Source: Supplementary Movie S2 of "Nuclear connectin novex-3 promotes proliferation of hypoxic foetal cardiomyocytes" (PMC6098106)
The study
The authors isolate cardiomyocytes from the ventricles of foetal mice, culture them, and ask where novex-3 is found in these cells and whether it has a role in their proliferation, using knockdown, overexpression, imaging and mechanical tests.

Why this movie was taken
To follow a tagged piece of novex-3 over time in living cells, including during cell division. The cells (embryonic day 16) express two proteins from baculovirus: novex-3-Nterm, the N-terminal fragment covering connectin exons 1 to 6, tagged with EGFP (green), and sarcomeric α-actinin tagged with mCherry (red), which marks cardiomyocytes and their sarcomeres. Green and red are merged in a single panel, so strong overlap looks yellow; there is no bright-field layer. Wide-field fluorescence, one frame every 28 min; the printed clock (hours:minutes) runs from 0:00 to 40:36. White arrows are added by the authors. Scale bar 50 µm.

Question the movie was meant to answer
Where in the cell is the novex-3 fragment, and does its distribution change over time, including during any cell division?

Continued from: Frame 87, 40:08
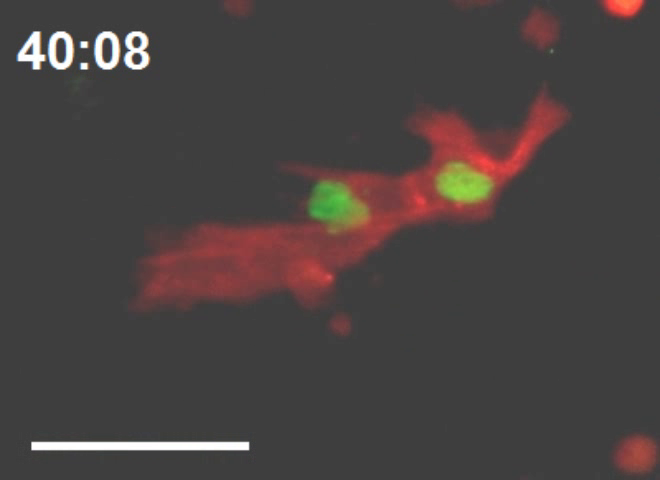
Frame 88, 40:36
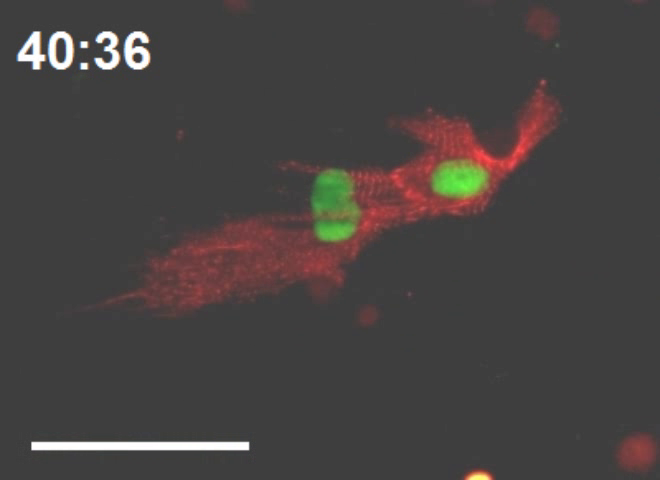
The cell's two nuclei settle into interphase form as its myofibrils become readable again. Novex-3-Nterm remains concentrated in both. Total nuclear EGFP rises modestly, more in the nucleus nearer the far arm, as expected from continued re-import, though sharper focus could contribute. It is not evident on Z-bands, even with EGFP viewed alone, so its nuclear preference outlasts division.

α-Actinin cross-bands about 1.7 µm apart fill the cytoplasm between the nuclei and the upper arm, while the far arm stays mostly dotted. Such order only 84 minutes after the unstriated view means that sarcomere disassembly was partial, its reassembly was fast, or blur exaggerated it. In neonatal rat cardiomyocytes, α-actinin begins reassembling as daughter nuclear envelopes form [PMC4467976], so rapid recovery is plausible.

One nucleus lengthens to about 17 µm and bears an EGFP-poor groove in line with α-actinin strands on both sides, so a myofibril probably indents it.

A jagged α-actinin-rich line crosses much of the bridge where banded fibres end, near the earlier α-actinin spot, and bright field shows a phase-bright seam close by. It could be a new junction between daughters, which would favour completed cytokinesis. The bridge is still about 13 µm wide and α-actinin strands pass beside the line, so binucleation remains possible.

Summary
A foetal cardiomyocyte combines migration, myofibril assembly and division while keeping novex-3-Nterm mainly in its nucleus. From 0:00 to 38:16 it keeps one nucleus with an intact envelope, repeatedly extending and withdrawing its margins, probably through actin-driven protrusion, adhesion turnover and actomyosin tension. Bright field shows that unlabelled cells crowd around it, so contact with them may also shape its edges. α-Actinin dots form a single row by 3:44, register into short cross-bands by 5:36 and spread into several striated bundles by 12:36. These persist as the edges around them move, and the cell later extends a long arm away from its original process. The nucleus shifts, turns and is sometimes grooved where myofibrils cross it.

The arm withdraws from 37:20. By 38:44 EGFP fills the cytoplasm, as expected after nuclear envelope breakdown, and at 39:12 α-actinin looks mottled. By 39:40 EGFP marks two nuclei, and by 40:08 it is strongly concentrated there, consistent with import into reformed nuclei. By 40:36 striations are clear between them, but completed cytokinesis is not shown.

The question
The movie answers partly: clearly for the main location, with limits on minor pools and mitotic detail. Novex-3-Nterm is predominantly nuclear throughout interphase (0:00, 5:36, 12:36, 27:32), spreads through the cytoplasm during division (38:44, 39:12), and returns to both nuclei (39:40 to 40:36). Loss and first return fit within 84 minutes. It shows no bright chromosome-like pattern at 39:12, and an EGFP-poor patch there could even be chromosomes excluding it. Crisp Z-bands at 29:52 and 40:36 carry no obvious EGFP, and the EGFP channel alone shows none, though a pool below the display floor could be missed. A nuclear localisation signal in connectin's N-terminal region, reported in other work [PMC11178842], offers one route into the nucleus. Chromosomes and envelope are unlabelled, and 28-min sampling misses fast steps. EGFP is often saturated, and both channels dim together at 17:44, so brightness cannot be read as protein amount. This is one followed cell with an overexpressed fragment; its neighbour also held cytoplasmic EGFP. Full-length novex-3 may differ.

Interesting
1. Myofibrils may indent the nucleus. EGFP-poor grooves align with α-actinin strands at 21:56 and 40:36, the earlier one also appears as a line in bright field, and it vanished as the nucleus slid away. Indentation is likely, but overlap by a fibre is possible. Confocal stacks with a lamin marker, before and after acutely inhibiting myosin, would test this.

2. Sarcomeric order may survive division or recover quickly. Cross-bands are clear at 40:36, 84 minutes after the mottled view. In neonatal rat cardiomyocytes, α-actinin reassembly begins as daughter nuclear envelopes form [PMC4467976], which would suit fast recovery, but blur could have hidden surviving Z-bands. Confocal imaging every few minutes, with α-actinin photobleaching, could separate persistence from reassembly.

3. The division may end in two cells or one binucleate cell. A jagged α-actinin-rich line crosses the bridge at 40:36, near a phase-bright seam, and could be a new junction; yet the bridge stays 12–13 µm wide from 39:40 to 40:36, so my confidence is low. Longer imaging with membrane and midbody markers, N-cadherin staining, and photobleaching of a freely diffusing cytoplasmic protein on one side would show whether cytoplasm is still shared.

